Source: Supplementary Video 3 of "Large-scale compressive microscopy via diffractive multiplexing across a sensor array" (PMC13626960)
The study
The authors build a microscope with an array of 48 camera sensors and a diffractive element that casts 15 shifted copies of the sample image onto the array; a computer later recovers one full image. They test it on freely moving C. elegans.

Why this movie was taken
It is the raw fluorescence recording, before reconstruction. Young adult hermaphrodites (strain INF418, myo-2p::GCaMP8f) carry a calcium sensor in the pharynx only (brighter when calcium rises). They crawl in an 8 mm × 8 mm microfluidic chip with 200 µm pillars, after 1 h in buffer without food. Static background is subtracted. Blue lines mark sensor boundaries; panels are drawn touching, although the real sensors have gaps between them. The frames show a 6 × 6 grid, while the paper describes 6 × 8; why is unsure. One worm can appear in several panels, and copies can overlap. Recorded at 120 frames per second for 15 s; clock in seconds at lower left. No scale bar.

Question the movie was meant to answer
What does each sensor record from the moving worms, and how do the signals change in position and brightness over time?

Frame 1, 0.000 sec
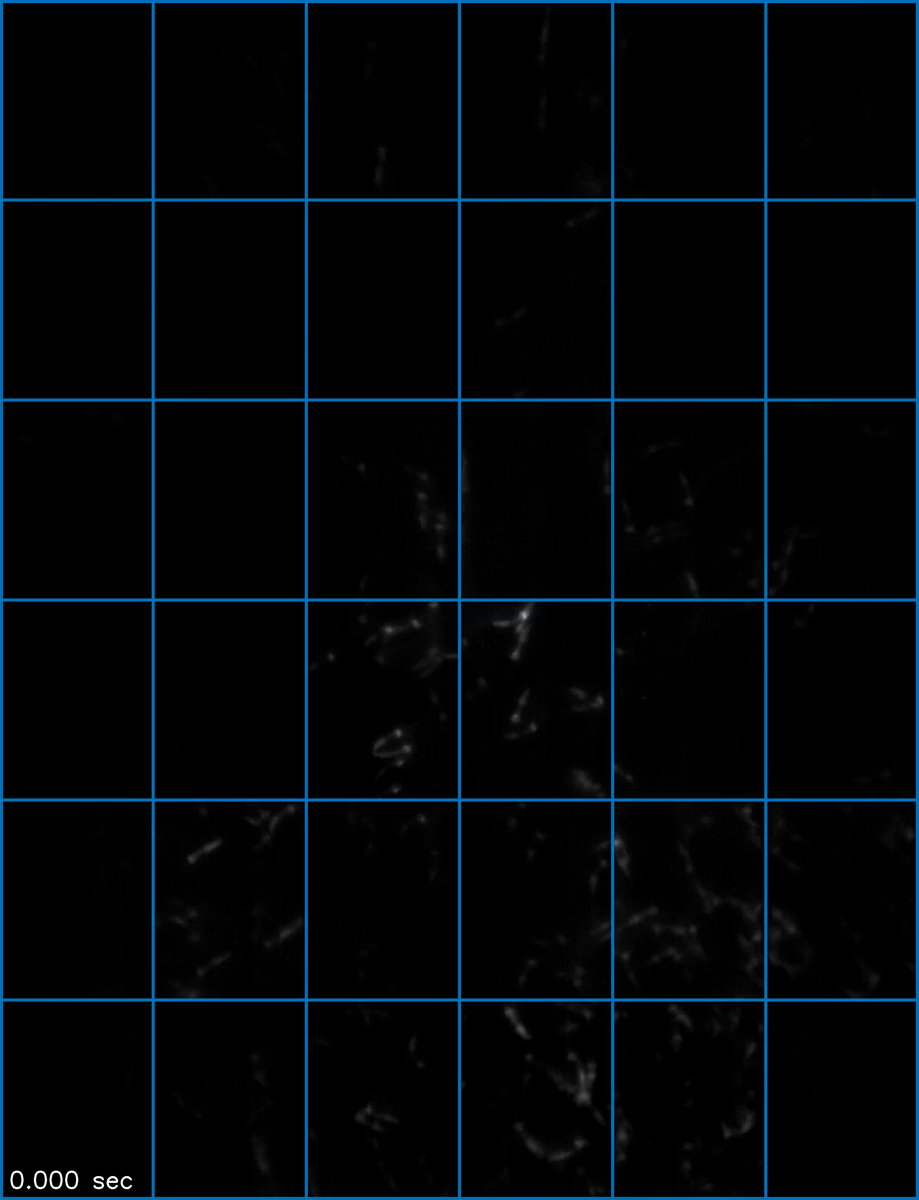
Each glowing streak is an image of a worm's pharynx, the muscular tube that pumps food into the gut. The myo-2 promoter confines GCaMP8f to pharyngeal muscle, so the rest of the body stays dark. From front to back the organ has a corpus ending in the metacorpus bulb, a narrow isthmus, and a terminal bulb that grinds bacteria. In other work, cholinergic MC neurons pace its action potentials; calcium entering through voltage-gated channels drives contraction, and relaxation follows as the muscle repolarizes. Pumping runs at about 4 Hz or more on food and becomes slower and irregular without it. After an hour unfed, these worms are probably in that low, variable state. The recording can follow calcium in the pharynx while body-wall muscle, unlabelled here, carries the head around.

At this instant many pharynges are visible at different orientations, several as slim rods with brighter, bulb-like spots, as expected if the bulbs hold more muscle. A hairpin with two bright spots near its open end could be two pharynges meeting or overlapping copies. Because copies differ in strength and focus, brightness differences between panels cannot be read as calcium differences, and one frame cannot show who is pumping.

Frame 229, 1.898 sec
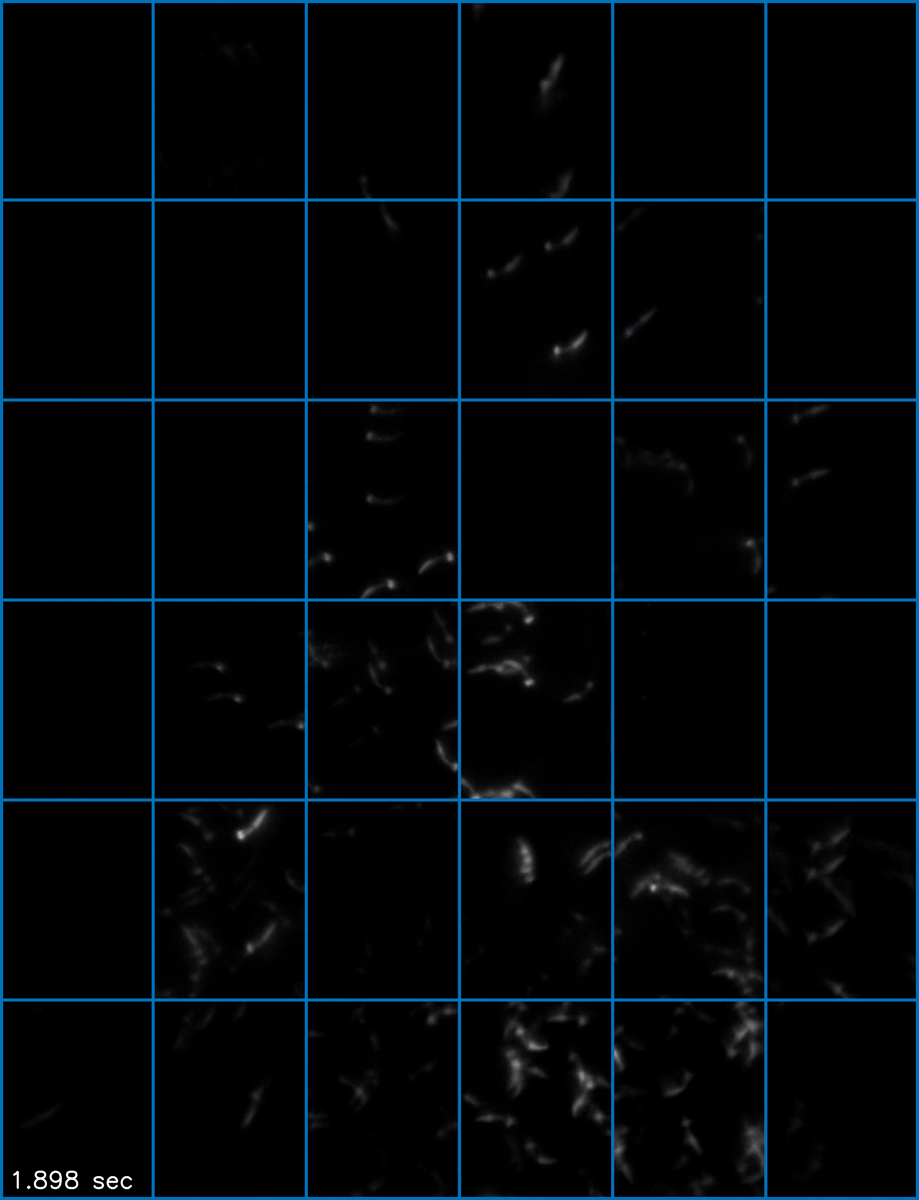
The worms start almost still and silent, then begin bending and pumping. For the first 0.2 s no pharynx changes, and most heads hardly turn until about 0.6 s; by 1.5 s head and body-wall muscles sweep them fast. The hairpin soon breaks apart, supporting overlap rather than a folded organ, and matching sets of three are probably copies of one pharynx.

Calcium then rises in one pharynx after another from about 0.2 to 0.8 s, and the rises repeat. A well-placed pharynx is steady until 0.55 s, then brightens near 0.65, 1.03, 1.35 and 1.65 s and fades between, with its outline still sharp. Its rod, faint neck and compact spot are probably corpus, isthmus and terminal bulb. Pulses every 0.3 to 0.4 s fit pumping at about 3 Hz. The shared quiet start could be a response to the excitation light: in other work short-wavelength light stops pumping, which then resumes in a burst [PMC8331187]. When the light came on here is not known.

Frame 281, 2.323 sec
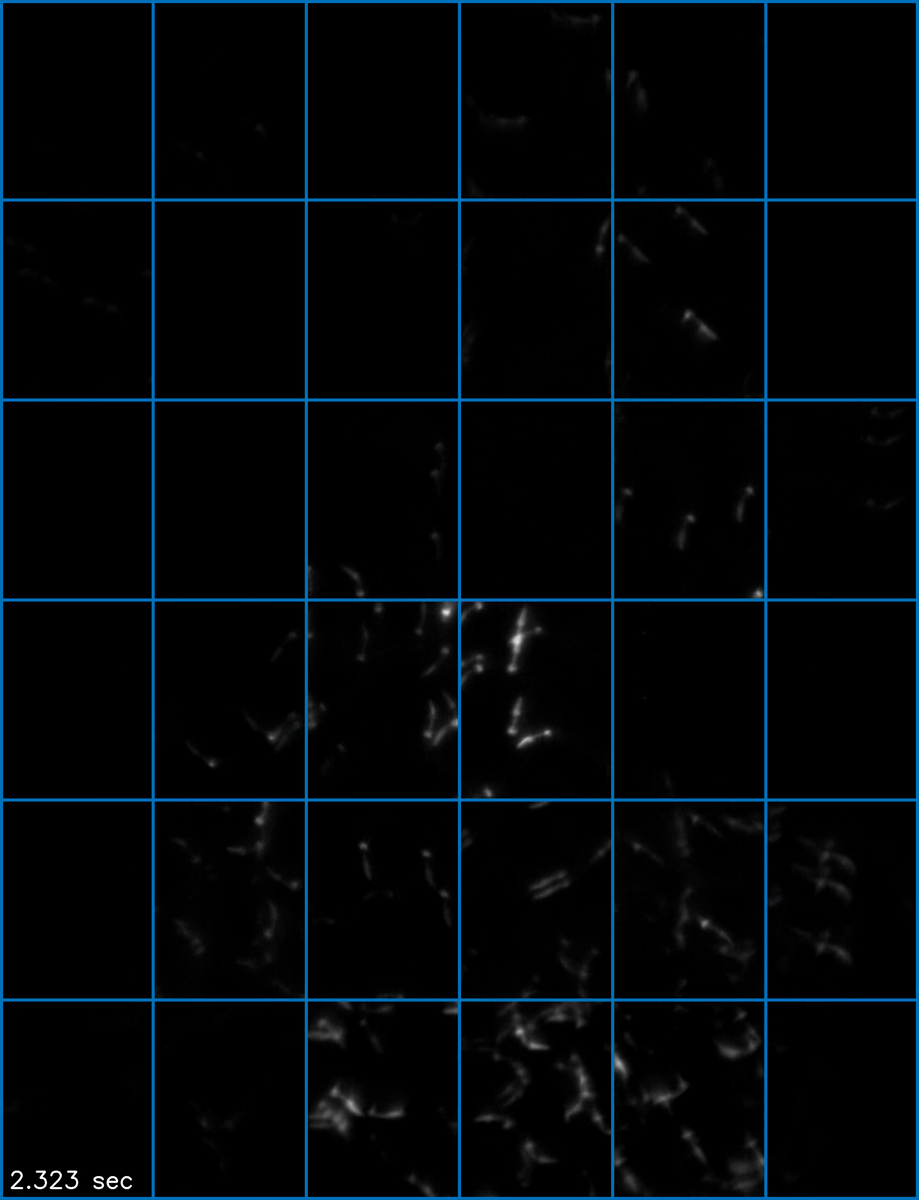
The worms' body-wall muscles keep swinging the heads, and the pharynges go on pumping as they ride along. One set of three pharynx images turns from crosswise to nearly lengthwise in about 0.4 s as it shifts sideways, keeping its spacing throughout, which strengthens the case for copies of one pharynx. If that is half a bend, the rate is a little over 1 Hz, faster than crawling on agar (about 0.5 Hz) and near free swimming (about 1.5 Hz) in other work [PMC2430527].

That pharynx is in the middle of a pump cycle as it turns: its signal falls by half by about 2.15 s and has recovered by the end of the interval. Two similarly angled images, probably of one other pharynx, stay bright until about 2.1 s, then dim together with little travel, as expected when the muscle repolarizes and calcium is cleared. GCaMP8f is fast enough to follow this. Where images cross, their light sums, so the brightest spots need not be active muscle.

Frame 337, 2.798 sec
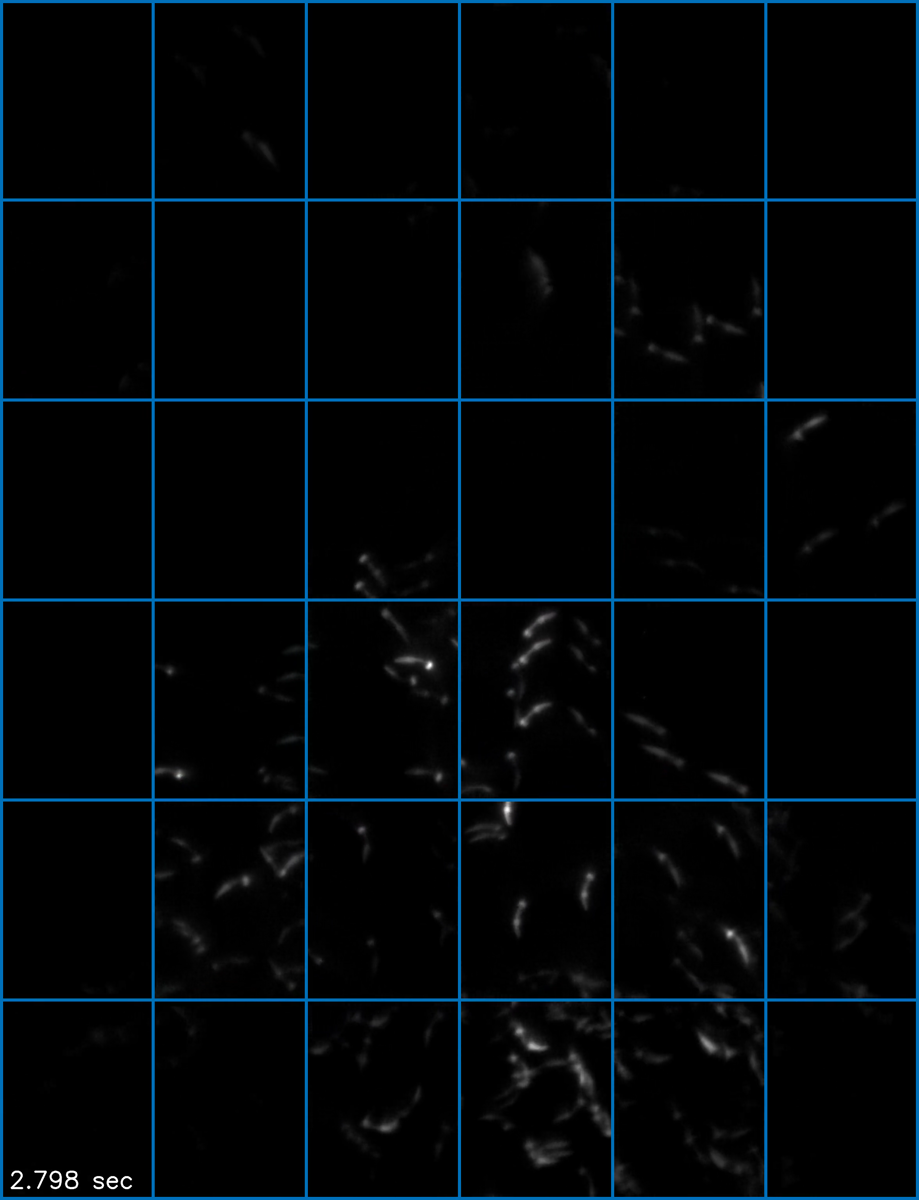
The worms' body-wall muscles carry the heads through repeated bends. A closely spaced pair of pharynx images lies crosswise, swings to nearly lengthwise by about 2.5 s, and is crosswise again by 2.7 s. If crosswise is the middle of the bend, this is about half a cycle, so near 1.5 Hz, like free swimming in other work [PMC2430527]. Some pharynges curve as they turn, so the head probably bends this muscular tube as well as transporting it.

A bright composite streak near the middle separates into three similar, curved pharynges after 2.65 s, so part of its brightness was stacked copies. Its muscle is also pumping: the signal peaks near 2.35 s, falls by half by 2.48 s and peaks again near 2.62 s. Other pharynges pulse on their own schedules. Another trio, barely visible at 2.65 s, brightens together by 2.72 s, which fits calcium entering one excited pharynx, since such a rise takes under 0.1 s in these pulses.

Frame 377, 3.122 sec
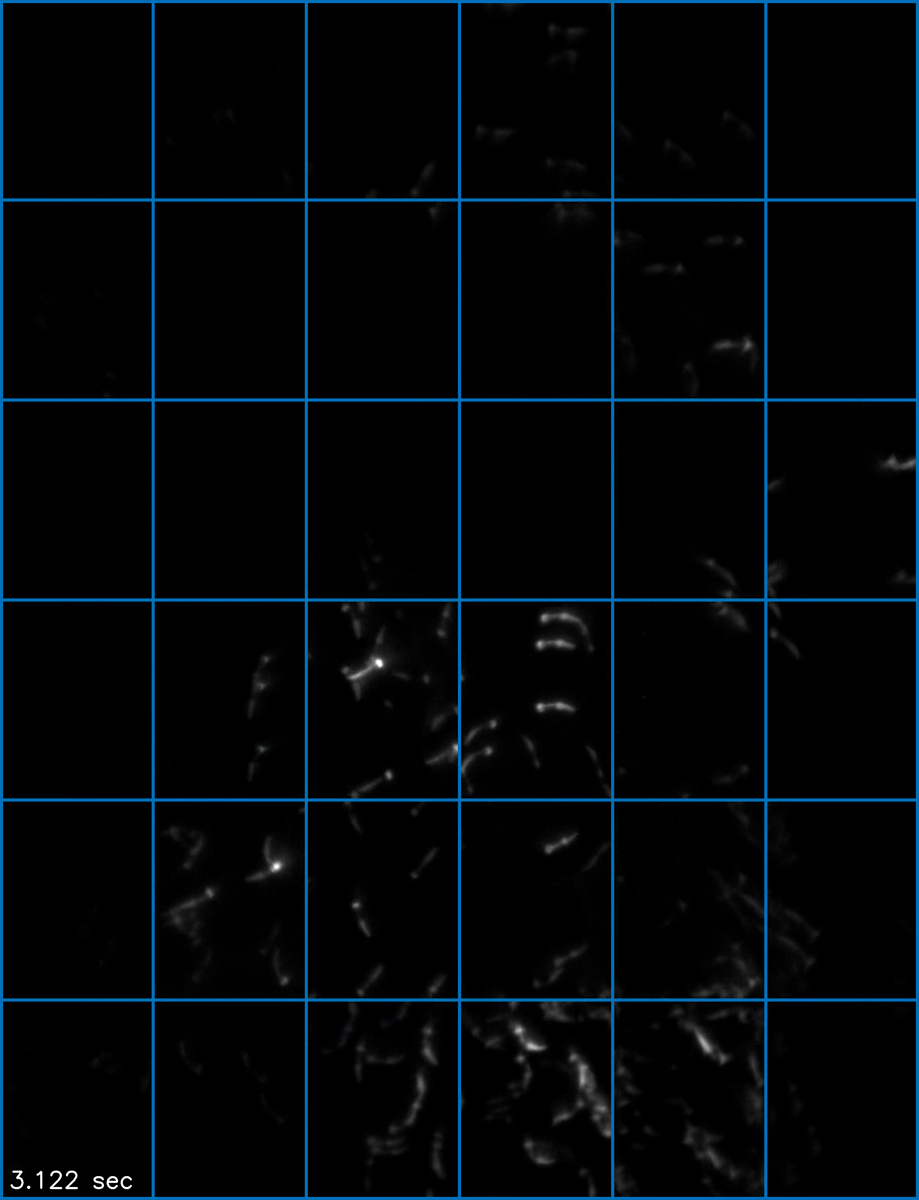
The worms bend at different times, each driven by its own motor circuit. One trio of pharynx images turns from nearly lengthwise through crosswise to the opposite tilt in about 0.3 s, sweeping fastest near 2.9 to 2.97 s. The central trio turns more slowly as it approaches the end of a bend, and some bright streaks in the crowded bottom row hardly move.

The pharynges keep pumping through these turns. The fast-turning trio is bright at about 2.85 s and dims by 3.05 s with its outlines still crisp, which favours calcium being cleared over loss of focus. The central trio is dim but sharp at 3.0 to 3.05 s, then its copies almost double in brightness together within 0.08 s, as expected when calcium enters excited muscle. Another pharynx fades by 2.97 s and recovers by 3.12 s. Elsewhere a bulb, probably terminal, outshines its rod in two similarly angled images, suggesting more muscle or higher calcium in that region.

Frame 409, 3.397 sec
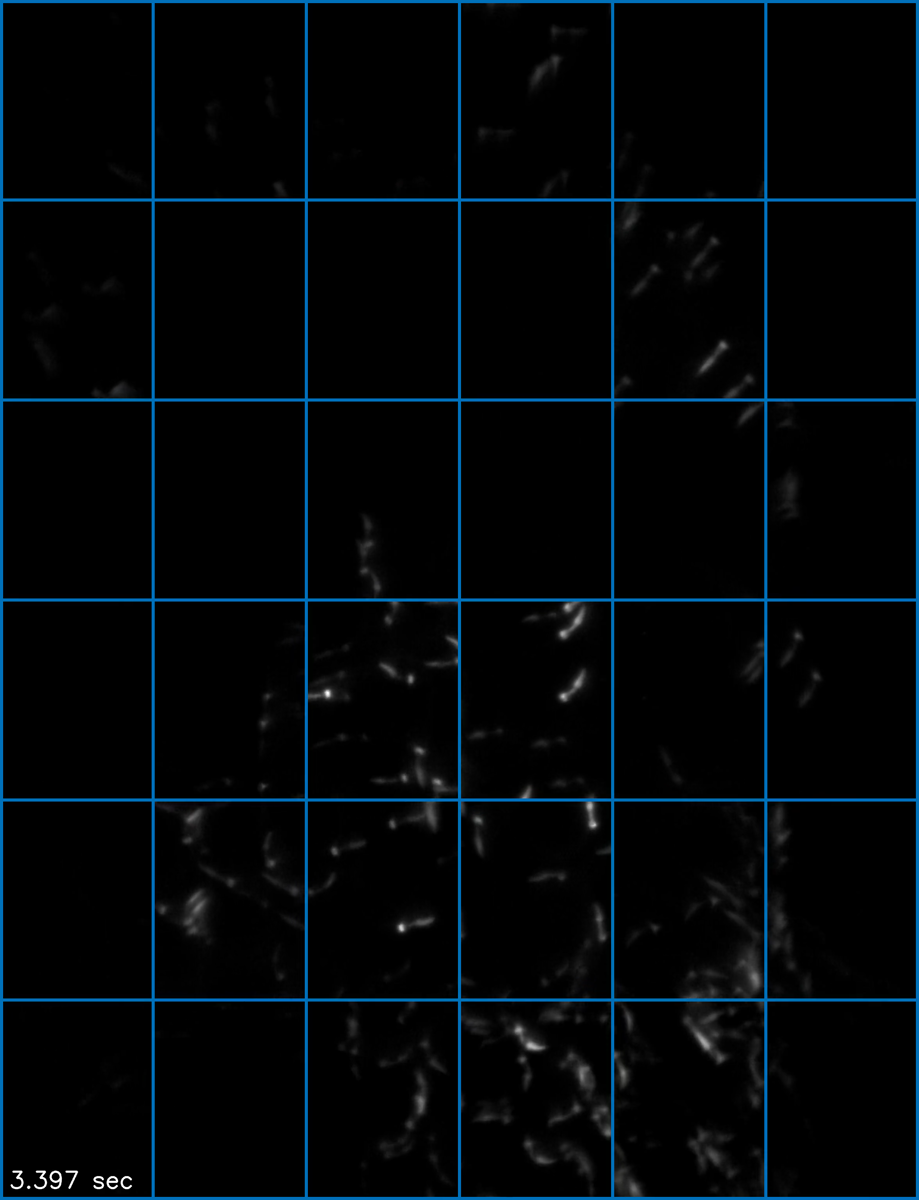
The body-wall muscles of the worm carrying the central trio now reverse its head bend: the pharynx lies crosswise until about 3.17 s, then turns roughly 45 degrees by 3.40 s. Its pharynx pumps while it turns. All clear copies are bright at 3.2 s, lose about a third of their signal by 3.30 s and are bright again by 3.38 s, with no change in sharpness. Pulses about 0.22 s apart mean roughly 4.5 pumps per second, close to the rate of feeding worms in other work. Several other pharynges pulse within the same interval, out of step with this one.

Another pharynx turns about 75 degrees while its bulb, probably terminal, stays brighter than the rod; the rod's far end travels farther than the bulb, as expected if a bending head swings the nose most. A second intense bulb stays bright after crossing copies separate around 3.22 s, so overlap cannot explain all of its brightness.

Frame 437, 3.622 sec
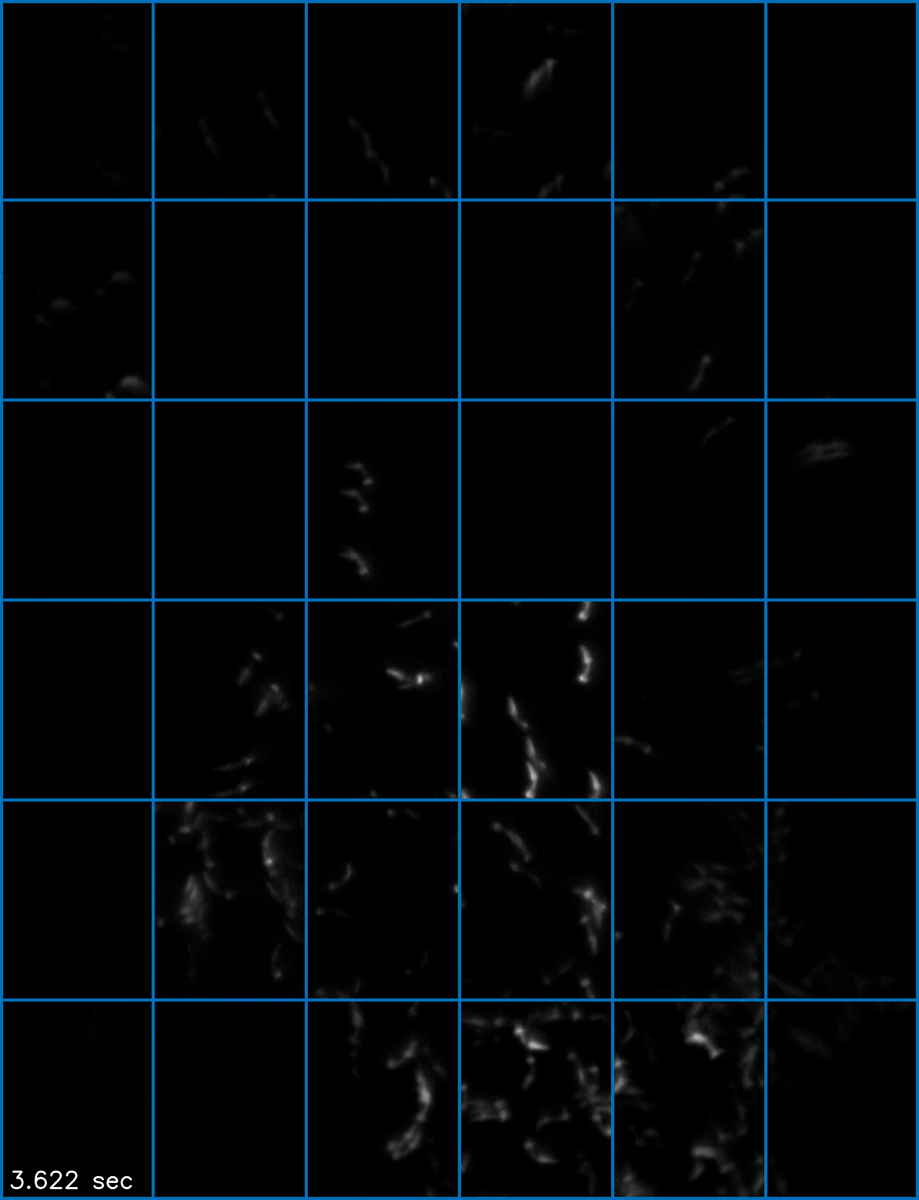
The worms' body-wall muscles continue their out-of-step head bends, and individual pumps show clearly. One trio of pharynx images turns from crosswise to nearly lengthwise, mostly after 3.47 s, and its corpora flare within about 0.1 s. The separate upper copy flares too, so overlap cannot be the cause; calcium entering corpus muscle fits best.

The central pharynx stays bright to about 3.48 s, fades by a third by 3.55 s and brightens again by 3.62 s as it completes its turn to lengthwise. This repeats the pulse spacing of about a quarter of a second. Three isolated copies of another pharynx fade together until about 3.5 s, then return by 3.6 s brighter and hooked, as if the head bends the organ during a new pump.

The pharynx with the intense bulb travels rod-first, probably nose-first, and vanishes as it crosses its sensor's edge by 3.6 s. Most of that loss is therefore departure, not relaxation.

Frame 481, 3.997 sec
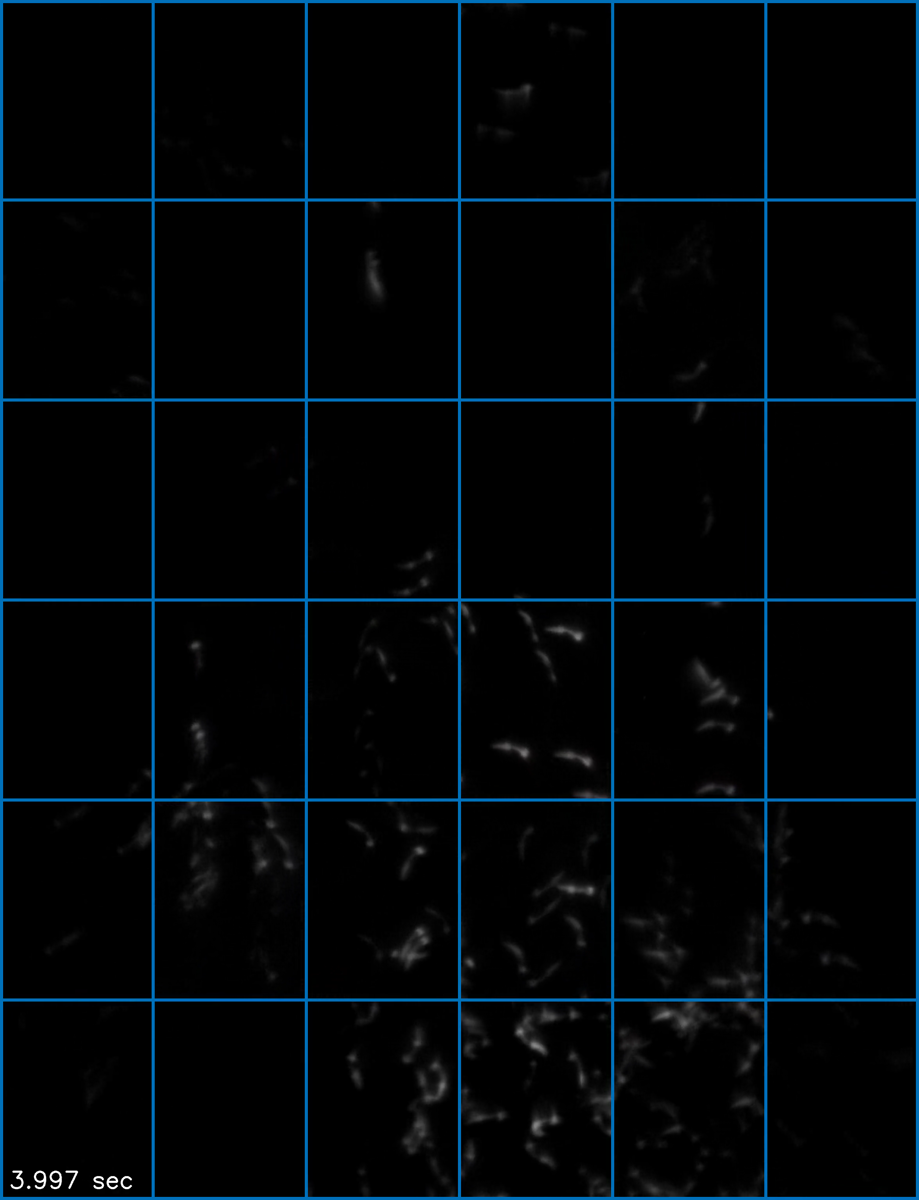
The central worm's body-wall muscles carry its head on through one long bend. Its three pharynx images pass from lengthwise to crosswise by 4.0 s, still turning the same way as since 3.17 s, with the probable terminal bulb now at the opposite end. The pharynx has swept about 150 degrees in 0.8 s, so this is one deep bend, not a bend and return. Its muscle pumps throughout: the copies brighten near 3.65 s, lose about 40% by 3.80 s and peak again at 3.90 s, a rhythm of about 4 Hz.

The hooked pharynx dims in all three copies by 3.70 s with little travel, so its brightening lasted only 0.1 to 0.2 s, about one pump. Lower down, two parallel pharynx images brighten by 3.70 s and the clearer one fades by 3.87 s, another pump-length pulse. A further pharynx brightens as it travels inward from a sensor edge, which its changing optical path could explain without calcium.

